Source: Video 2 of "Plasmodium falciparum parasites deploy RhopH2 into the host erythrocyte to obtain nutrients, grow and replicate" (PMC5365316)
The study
The authors tag RhopH2 with HA and add a glmS ribozyme to its gene, so that adding glucosamine lowers its expression. They then ask what the protein does in the blood-stage parasite growing in human erythrocytes.

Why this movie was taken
Live schizonts were filmed at the end of the second cell cycle to look at exit from the host cell and entry into new ones. Here RhopH2-HAglmS parasites had been kept in 3 mM glucosamine for two cycles; a companion movie shows the same line releasing merozoites. Transmitted-light, greyscale single view at 37 °C; no fluorescent marker is described. The cells are a settled monolayer of erythrocytes. Recorded at four frames per second; the printed clock runs from -3 to 120 s, with 0 s set at the start of rupture. No scale bar is stated. The green line at the right edge is unexplained.

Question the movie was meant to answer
After RhopH2 knockdown, what happens to the schizont, its merozoites and the neighbouring erythrocytes around the time of rupture?

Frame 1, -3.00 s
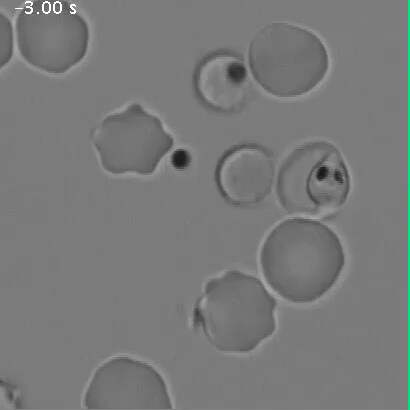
Malaria parasites here are nearing the end of their time inside erythrocytes. Normally a schizont divides into some 16 to 32 merozoites around one compact haemozoin crystal mass, the waste of haemoglobin digestion. Proteases then break down the vacuole and host membranes, and merozoites scatter within seconds, deform nearby erythrocytes and invade. RhopH2 belongs to the RhopH complex, which merozoites store in rhoptries and carry into the next erythrocyte. Other work places the complex at the host membrane, where it supports nutrient uptake. Two cycles of knockdown therefore test whether parasites short of RhopH2 can still mature, exit and invade.

Three seconds before rupture, at least two erythrocytes contain pigment. One is rounded and pale with a single dense haemozoin mass, as in a late schizont, though no separate merozoites are resolved. The other holds a parasite filling only part of its host, with two pigment clumps, so it may be a less advanced parasite or a double infection. Either could be the one about to rupture. Most neighbours are smooth, but two are already crenated, so this rupture cannot have caused their spikes. A dark body outside the cells is probably haemozoin left by an earlier rupture.

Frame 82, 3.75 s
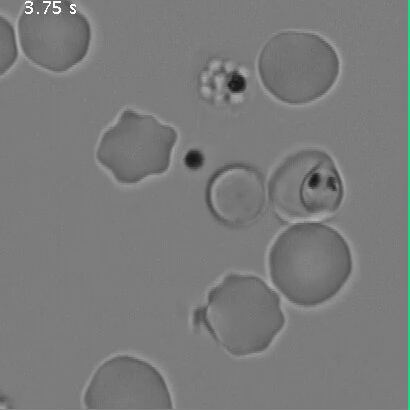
The rounded schizont with the single haemozoin mass is the one that ruptures, while the other pigmented cell stays intact. Its host outline loses most of its contrast at about 0 s, and by 3.75 s only a faint rim is left, drawing in around the parasite. The erythrocyte has probably lost its remaining haemoglobin as its membrane became leaky, which removes the refractive contrast between cell and medium. In other work the host membrane is perforated just before it breaks (PMC8167364), so this fading need not mean a wide opening. As it happens, a cluster of small bodies, about ten in this focal plane, becomes visible around the pigment. These are probably merozoites, so knockdown has not prevented this parasite from dividing into separate-looking units. Some of the new clarity may come from the cluster moving into focus, since the haemozoin sharpens too.

The merozoites have not scattered. The cluster instead draws in more tightly than the original cell, whereas in the companion movie of the same line merozoites spread over more than one erythrocyte diameter within about a quarter of a second of rupture. Incomplete separation from the residual body or an unbroken vacuole or host membrane could each hold them together. No neighbouring erythrocyte is visibly contacted or deformed by a merozoite yet.

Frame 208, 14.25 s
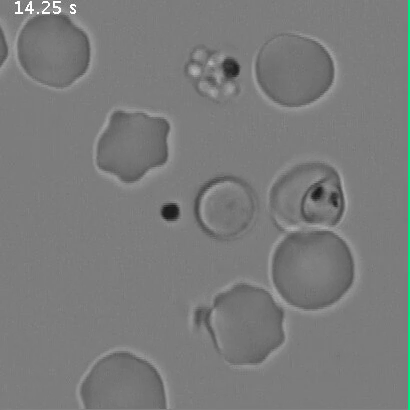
More than ten seconds after the host became leaky, the merozoites are still bound to one another and to the haemozoin. They shift and tumble slightly within the cluster, and by 14.25 s it looks a little looser, with rounder, more distinct units, although focus could account for some of that. None visibly breaks away. The free pigment body meanwhile drifts well away from the crenated erythrocyte, so loose material can move here, whereas the schizont's own pigment stays with its merozoites. That favours a physical tether over merozoites that are free but simply not dispersing.

A very faint rim can be followed beside the cluster to about 6 s, closing in on the merozoites until it is lost against them. It is probably collapsing host or vacuole membrane, which makes persisting membrane a good candidate for the tether. Incomplete separation from the residual body is not excluded, because no membrane is resolved after that.

The nearest erythrocyte stays smooth and untouched, and the crenated cells keep their earlier spikes, so there is no sign of invasion. This release failure fits knockdown, but one schizont cannot establish that RhopH2 loss caused it, directly or through poor maturation.

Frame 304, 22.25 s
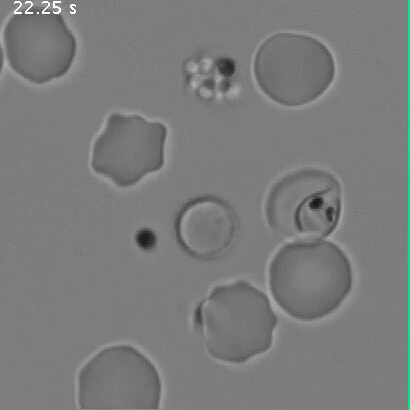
More than 22 s after rupture, the merozoites still have not dispersed, and the haemozoin remains at the edge of their cluster. Individual units shift slightly and alternate between bright and dark as they pass through focus, so the cluster is several layers deep, but none leaves and the group spreads little. Elastic recoil of the host membrane normally helps fling merozoites outward at the moment of rupture; no such movement has been seen here. Either that recoil was lost without effect, or the membrane has not yet broken widely enough to recoil. Merozoites joined to a residual body or held by remnant membrane would both look like this.

The free pigment drifts alongside a pale, rounded cell, so fluid flow probably carries both, while the cluster barely moves, like the settled erythrocytes. This weakens my earlier comparison with the free pigment, since the cluster may simply be stuck to the surface; its cohesion still supports a tether.

The adjacent erythrocyte remains smooth, with no merozoite contact or deformation to suggest attempted invasion.

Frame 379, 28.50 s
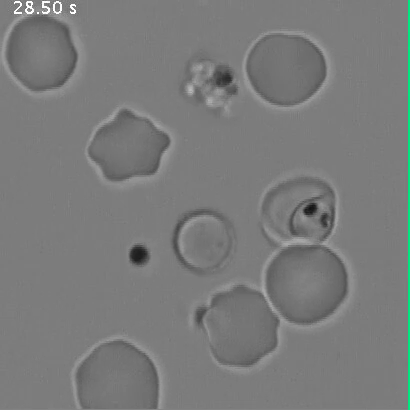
The merozoites remain bound together 28 s after rupture, and their cluster now tumbles as one body. The haemozoin dims, darkens again and ends deeper among the merozoites, while individual units blur into one another. That fits a multilayered cluster rolling through focus better than merozoites separating or breaking down. A faint wisp trails from its lower edge at 28.50 s; it could be a defocused merozoite or membrane remnant, but nothing has detached.

The cluster and the settled erythrocytes all shift slightly, so my suggestion that the cluster is stuck to the surface looks weaker. Keeping together while rolling supports an internal tether, though residual-body attachment and remnant membrane remain indistinguishable.

The nearest erythrocyte drifts closer but stays smooth, with a gap still visible. The crenated erythrocyte's profile becomes more pointed late in the interval, probably because it turns or tilts; no merozoite touches it, so this is not evidence of invasion.

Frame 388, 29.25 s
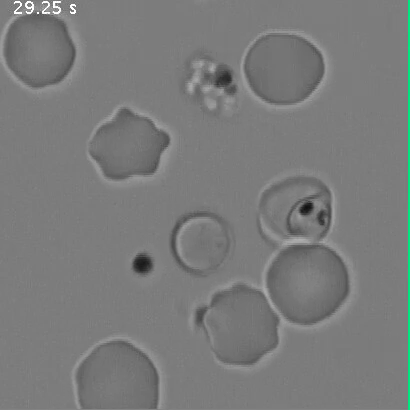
The merozoites are still held together at 29.25 s, and nothing in this short interval amounts to release. At the cluster's lower edge, the faint wisp gives way to a paler, rounded body about the size of its neighbours. I now think it is more likely a merozoite coming into focus than a membrane remnant, though it is still blurred. Darker gaps also open between some units, which fits continued rolling or slight flexing of the group. No merozoite leaves, and the haemozoin stays in place among them, so a flexible internal tether remains plausible.

The free pigment moves several times farther than the pale cell beside it, and in a different direction. Shared flow therefore cannot explain all of its motion, and Brownian jostling of a small unattached particle probably contributes.

The nearest erythrocyte remains smooth and separated from the merozoites by a narrow gap, so proximity has still not become contact or invasion.

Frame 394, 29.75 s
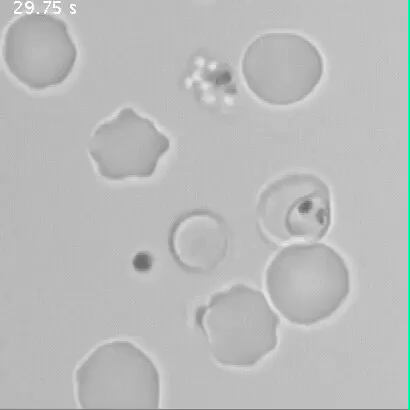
The merozoites remain tethered around their haemozoin at 29.75 s, and none leaves during this half second. The blurred body at the cluster's lower edge sharpens into a bright, rounded unit like its neighbours. It begins to do so by 29.50 s, before the whole field brightens, so the change is probably a real move into focus and strengthens its identification as a merozoite rather than a membrane remnant. The other units also look more distinct, but they keep roughly the same arrangement, which fits slight rolling or flexing of the group better than separation.

The illumination rises across the field by 29.75 s, so the paler erythrocytes and haemozoin do not indicate haemoglobin loss or crystal dispersal. The second infected cell keeps its outline and both pigment clumps, with no sign of rupture. The nearest erythrocyte edges marginally closer to the cluster but stays smooth, without visible contact or deformation.

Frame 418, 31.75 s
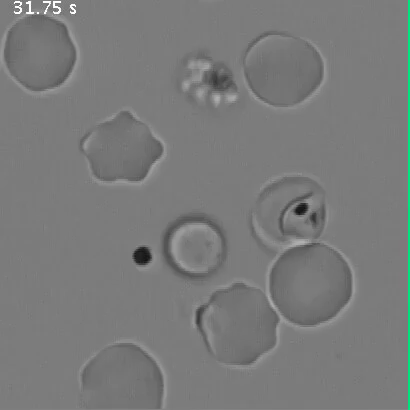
The merozoites stay tethered around their haemozoin through 31.75 s, about half a minute after the host became leaky. At 30.00 s the whole field jumps in focus: erythrocyte edges fade, the pale cell gains a thick rim, and most merozoites blur. As focus partly recovers, several bright units line the cluster's lower edge while the haemozoin looks more broken up. That probably reflects a different plane through a layered, slightly rolling group, not new separation or crystal breakdown, and no unit leaves.

The sharper parasite boundary in the second infected cell also follows the focus change, so it does not show progress toward egress; its host remains intact. Small specks stand out more clearly inside the pale cell, but they were already there before the focus change, so they are internal remnants or surface material and not a new infection.

The nearest erythrocyte shows darker edge shading without indentation, and a narrow gap still separates it from the merozoites. The later darkening is field-wide illumination, not pigment or haemoglobin accumulating.

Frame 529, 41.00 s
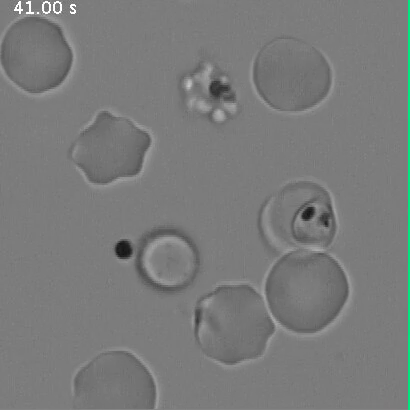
The merozoites still fail to disperse more than 40 s after their host opened, and the haemozoin stays lodged among them. Over these nine seconds the group reorients: the pigment sits at its edge around 36 s, then lies among the merozoites again as a darker, more compact mass. One unit projects from the lower edge, at first blurred and later sharp and bright, but it never detaches. The cluster ends slightly longer and more open, so its attachments seem to flex, although rolling could also change its profile. This compact pigment supports reading its earlier broken look as focus or orientation, not crystal breakdown.

The nearest erythrocyte drifts away and widens the gap, which suggests that no merozoite was holding it; it stays smooth. In the second infected cell, the parasite's boundary looks rounder and more complete, probably because the cell tilts, and its host remains intact. The free pigment comes up to the pale cell, then separates and nears it again, so it has probably not adhered firmly.

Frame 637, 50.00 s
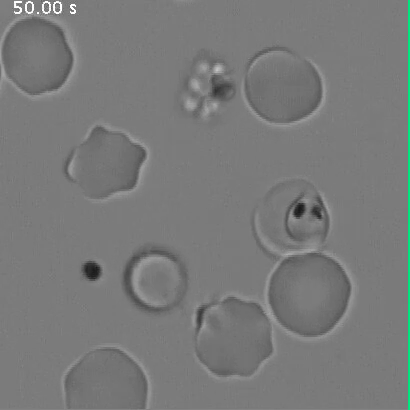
The merozoites remain tethered at 50 s, and their group rolls again without releasing any. The haemozoin shifts to the side facing the nearest erythrocyte and becomes paler, while six or seven bright units form a loose arc on the opposite side. The unit that projected from the lower edge is drawn back into the group's outline or rolls out of view; no loose merozoite appears nearby. A faint rounded margin surrounds the pigment at 50 s. It could be the residual body or digestive vacuole that holds the crystals, which would suit incomplete separation from the residual body, but defocus could also produce such a rim.

The nearest erythrocyte drifts back toward the cluster yet stays smooth and separate, so it shows no response to the merozoites. The second infected cell's parasite now looks tapered, probably from tilting, and its host is intact. The free pigment moves steadily away from the pale cell, confirming that it had not adhered. One crenated erythrocyte looks more scalloped, without merozoite contact, so turning or medium-driven crenation is more likely than invasion.

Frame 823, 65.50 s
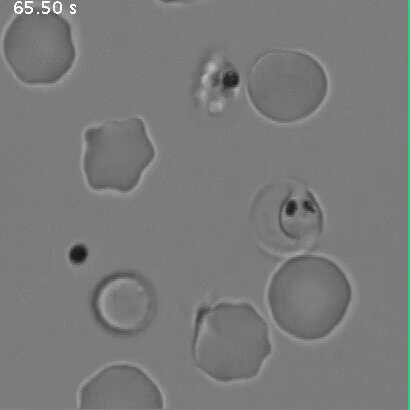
The merozoites remain bound around their haemozoin more than a minute after rupture, so whatever confines them has held throughout. The group rolls again: its open arc of units becomes a narrower, overlapping profile, and individual merozoites blur together, but none separates. The haemozoin returns to a dense, compact mass and the faint margin seen around it at 50 s is no longer distinct, so that rim was probably defocus and gives little support for a residual body.

The nearest erythrocyte comes closest to the cluster around 55 to 58 s, then the gap partly reopens and narrows again by about 64 s. The pigment faces it, with most merozoites behind, and although its outline becomes slightly less round, there is no indentation or sustained attachment to suggest invasion. The second infected cell's host rim fades late in the interval, probably through tilt or focus, but remains traceable around an intact parasite. The upper crenated cell shows fewer, broader points as it turns.

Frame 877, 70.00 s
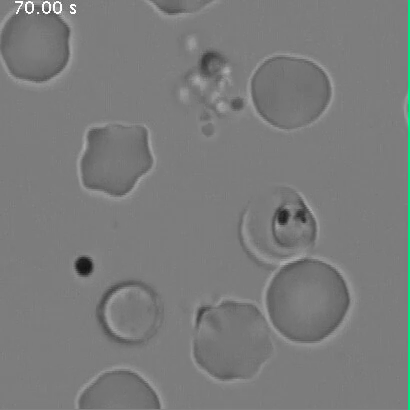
The merozoites finally begin to disperse, nearly 70 s after rupture. The cluster stays compact until about 67.75 s, when individual units become more distinct. From about 68 s the haemozoin jumps away from the nearest erythrocyte by roughly a third of an erythrocyte diameter in about 0.75 s, some twice as far as it had moved in any similar interval while the cluster was held. By 68.50 s one merozoite stands apart beside that erythrocyte, and by 70.00 s others are scattered around the haemozoin across about one erythrocyte diameter. Units turn bright or dark and the haemozoin turns pale and ring-like as they leave focus, but the widening gaps show real separation, not just rolling.

This sudden jump, with cohesion lost within about two seconds, fits a confining membrane giving way better than gradual detachment from a residual body. It could be vacuole or host membrane. The host's is a strong candidate, because in other work it breaks after the vacuole (PMC8167364), and another egress mutant leaves merozoites clustered in partly ruptured membranes (PMC5500368). No membrane is resolved at this moment. The spread is modest and several units remain grouped, so release is still incomplete.

The merozoite closest to the neighbouring erythrocyte has not visibly deformed it; that cell stays smooth. The second infected cell remains intact.

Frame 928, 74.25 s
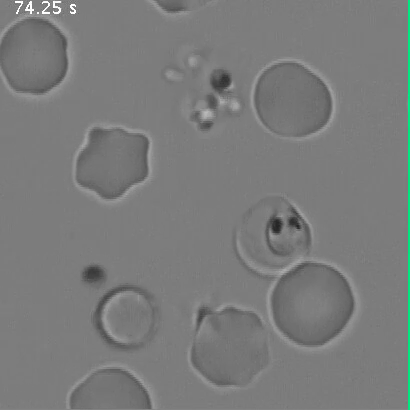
The merozoites are now partly free, but the fast phase of dispersal has given way to slower drifting. Two pale bodies move away from the haemozoin on the side opposite the nearest erythrocyte, and by 74.25 s a clear gap separates them from the rest. The others stay in a loose string beside the pigment, and the lowest one moves back toward its neighbours. Changing spacing within the group shows that the original cohesion has loosened. The haemozoin swings back toward the nearest erythrocyte by about 72 s, undoing most of its jump at release; that erythrocyte shifts the same way but much less, so flow explains only part of it. Movements that reverse like this look more like flow, Brownian motion and perhaps slack residual attachments than a continuing pressure-driven burst. The haemozoin regains its compact, dark profile, confirming that its ring-like look at 70 s was defocus.

The merozoite closest to the neighbouring erythrocyte moves back toward the group by about 72 s, so it had probably not attached firmly. That erythrocyte changes outline slightly but shows no local indentation, and invasion is still not seen. The second infected cell remains intact.

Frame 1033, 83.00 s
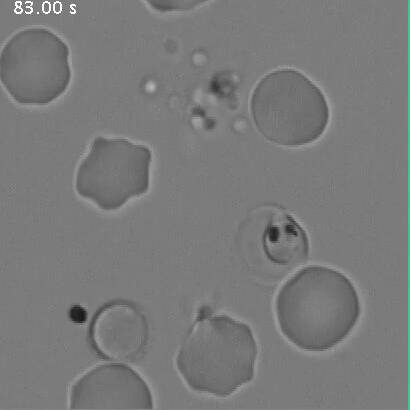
The merozoites keep separating slowly, so whatever held them together has now let go of more of them. By 83 s at least four stand alone, spread over slightly more than one erythrocyte diameter, while a small group stays beside the haemozoin. The wandering units reverse direction and switch between bright and dark as they change depth. That fits Brownian motion and flow better than residual pressure, and weakens the idea that residual attachments still link the outer ones. The haemozoin's paler, granular look late in the interval is probably defocus or overlap with merozoites.

Merozoites now begin to meet the nearest erythrocyte. One touches its edge at about 75.25 to 75.5 s and is clear of it a quarter of a second later; further close approaches follow at about 77 s and around 80 s, and the unit backs away by 81.5 s. The erythrocyte shows no indentation at any of these, so firm attachment and invasion are not seen. Contacts this short are probably chance collisions and cannot show whether these merozoites are competent.

The second infected cell's host rim is very faint by 83 s while its parasite stays sharp. Focus or tilt probably explains this, as earlier, and there is no sign of egress.

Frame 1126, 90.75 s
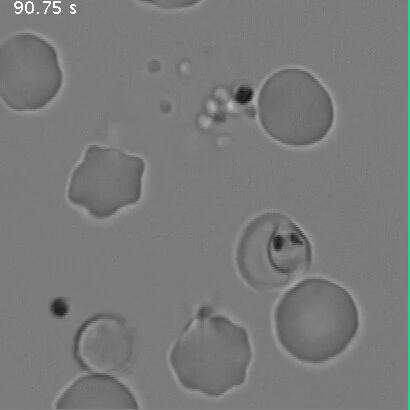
The merozoites have split into two populations: a few outliers drift freely, while most remain loosely associated with the haemozoin. By 90.75 s three outliers lie farther from the pigment than before. The remaining units draw closer together from about 88 s, so dispersal is no longer progressing as a whole. Mutual adhesion or residual membrane could hold this core, though its changing spacing argues against a rigid attachment. The haemozoin turns from pale and granular to compact and dark, supporting defocus as the cause of its earlier look.

The pigment and one dark, merozoite-sized body come up to the nearest erythrocyte, and the body stays at or very near its edge from about 89.5 s. The membrane shows no indentation, so this may be passive proximity or early attachment; invasion is not seen.

The second infected cell's host rim becomes distinct again, confirming that its fading was focus or tilt rather than egress.

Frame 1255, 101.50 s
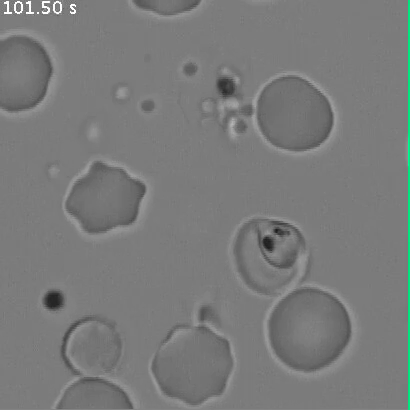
The freed merozoites now reach other erythrocytes, and one probably attaches. The dark, merozoite-sized body noted earlier stays beside the nearest erythrocyte through 101.5 s, about 12 s in all, while its neighbours rearrange, so weak adhesion now looks likelier than chance proximity. The erythrocyte is notched exactly where it sits at about 94.25 s and again at 100.75 s, each time by roughly 5% of the cell's diameter and for only about a quarter of a second. Repeated dents at this site suggest that the merozoite briefly pulls or pushes the membrane, though membrane flicker against a passive body could look similar. They are far weaker than the strong deformation that precedes most successful invasions elsewhere (PMC4344246), and nothing enters.

A paler body meets the upper crenated erythrocyte from about 94.25 to 99.75 s, then a gap opens by 101.5 s, so it did not attach firmly. That cell's spikes predate this encounter.

The haemozoin separates from the core merozoites by 98 s, then returns alongside them. This weakens the residual-body tether further; mutual adhesion, holding by the attached unit, or membrane may keep the remaining core together. A faint curved line beside the core from about 99 s could be such a remnant. About five outliers now drift alone. The second infected cell tilts but stays intact.

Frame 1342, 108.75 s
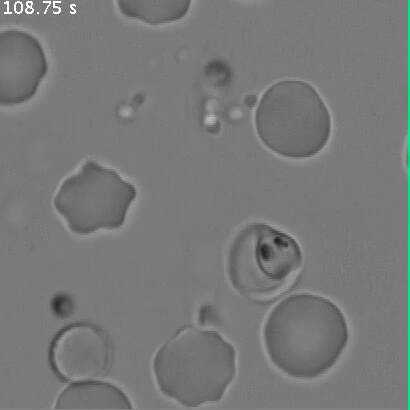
The merozoites' core is now coming apart, while one merozoite still clings to the nearest erythrocyte, about 19 s after reaching it. The attached merozoite keeps to that cell's edge, shifting slightly along it, even as the haemozoin and most other units move away from about 106 s. This strengthens weak adhesion over chance proximity, and makes it unlikely that the attached unit was holding the core together, as I suggested. The erythrocyte stays smooth beside it in this interval and nothing enters, so the encounter has not visibly progressed to invasion.

The faint curved line beside the core becomes clearer, and at about 103.5 to 106 s it forms much of a ring roughly one erythrocyte across, with the haemozoin and the core merozoites inside and most outliers outside. It is probably a ghost of the host membrane, or less likely of the vacuole, which would explain why these units stayed together longest. By 108.75 s only two or three units remain grouped, with a clear gap to the haemozoin, so the pigment no longer anchors them.

Other outliers keep wandering: one passes the upper crenated erythrocyte and fades out of focus without attaching, while two others end side by side. The second infected cell remains intact.

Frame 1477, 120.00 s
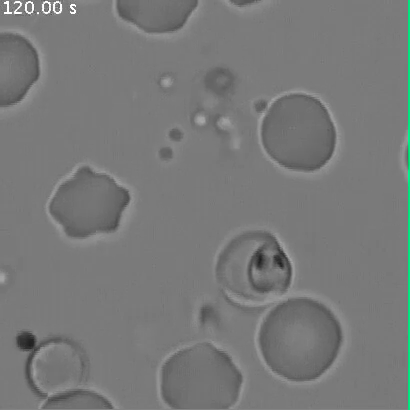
The merozoites are now mostly separate, but none has visibly invaded by 120 s. The last small group opens into individually drifting units, and the haemozoin fades as it leaves focus. Two outliers stay near each other from about 112 s, yet their spacing widens and narrows, so shared flow or a loose link fits better than rigid attachment.

The merozoite on the nearest erythrocyte moves with it and slides along its edge, after about 30 s there. A second merozoite joins it at the cell's edge from about 109.25 to 111 s, then leaves. The erythrocyte dimples slightly under the first at about 112.5 to 113 s and then smooths again. In other work internalisation starts on average 9 to 13 s after contact, following strong deformation, and takes another 10 to 11 s (PMC4344246). This contact is therefore probably adhesive but unproductive, though the movie ends too soon to exclude later entry.

The free pigment reaches the pale cell again, probably by drift. The second infected cell remains intact. Overall, this RhopH2-depleted schizont became leaky but dispersed its merozoites very late. A host or vacuole membrane that broke down incompletely, perhaps through poor maturation, could explain that; one cell cannot separate these from a direct RhopH2 role.

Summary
A mature schizont normally opens its vacuole and host membranes and scatters 16 to 32 merozoites within seconds; these then deform and invade erythrocytes. RhopH2 is stored in merozoite rhoptries and, in other work, supports nutrient uptake after invasion. Here one RhopH2-depleted schizont lost its host's contrast at about 0 s, probably as the membrane leaked, and a faint rim drew in around the parasite over the next few seconds. This exposed about ten merozoite-like units in one focal plane. They stayed clustered around the haemozoin, rolling and flexing, until about 67.75 s. The haemozoin then jumped by about a third of an erythrocyte diameter in under a second and the units separated, spreading about one erythrocyte diameter by 70 s. Slow drifting, probably Brownian motion and flow, separated most of the rest by 120 s. At about 103.5 to 106 s a faint ring, roughly one erythrocyte across, enclosed the haemozoin and the last grouped merozoites, probably a membrane ghost. One merozoite reached the nearest erythrocyte at about 89.5 s and remained there to the end, with a few shallow, brief dents but no entry. The second infected cell stayed intact.

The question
The movie answers this partly. After knockdown, this schizont still ruptured and formed separate merozoites, but they dispersed more than a minute late; in the companion movie of the same line they scatter within about a quarter of a second, and invasions follow. The frames at -3.00 and 3.75 s show the host's loss of contrast, 28.50 and 50.00 s show the persistent cluster, and 68.50 to 83.00 s show release. Neighbouring erythrocytes showed no strong deformation or entry; dents at 94.25 and 100.75 s reached only about 5% of the cell's diameter, and the crenated cells were spiked before rupture. The contact from 89.5 to 120 s looks like weak adhesion, but recording ends too soon to exclude later invasion. One schizont cannot show that RhopH2 loss caused the delay. In another study RhopH2 knockdown begun at the trophozoite stage of the same cycle left egress and invasion intact (PMC5349850), so an indirect effect of poor growth over two cycles is more likely than a direct role.

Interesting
1. Loss of host contrast and merozoite dispersal were separated by about 68 s. Membrane that leaked but did not break open could have held the cluster: the shrinking rim, the sudden jump at release and the later ring all fit this, and parasites lacking SERA5 leave merozoites transiently trapped in partly ruptured membranes (PMC5500368). I am confident of the delay and moderately of a membrane cause; whether it was host or vacuole membrane is open. Filming labelled vacuole and host membranes in many knockdown and control schizonts would test it, with complementation to test dependence on RhopH2.

2. One merozoite stayed at an erythrocyte's edge for about 30 s, sliding, moving with it and sitting in brief dents. Entry usually starts 9 to 13 s after contact (PMC4344246), so adhesion without progress to invasion is fairly likely, but this may reflect ageing or immature merozoites rather than RhopH2 loss. Longer filming, calcium imaging and mechanically released merozoites of matched age would help.

3. Only about ten units were resolved in one plane, and fewer than that were clear at 120 s. Nutrient shortage during growth may have reduced merozoite number, but my confidence is low because units overlap and leave focus. DNA-stained three-dimensional counts in egress-blocked schizonts would test this, and extra nutrients might rescue it.

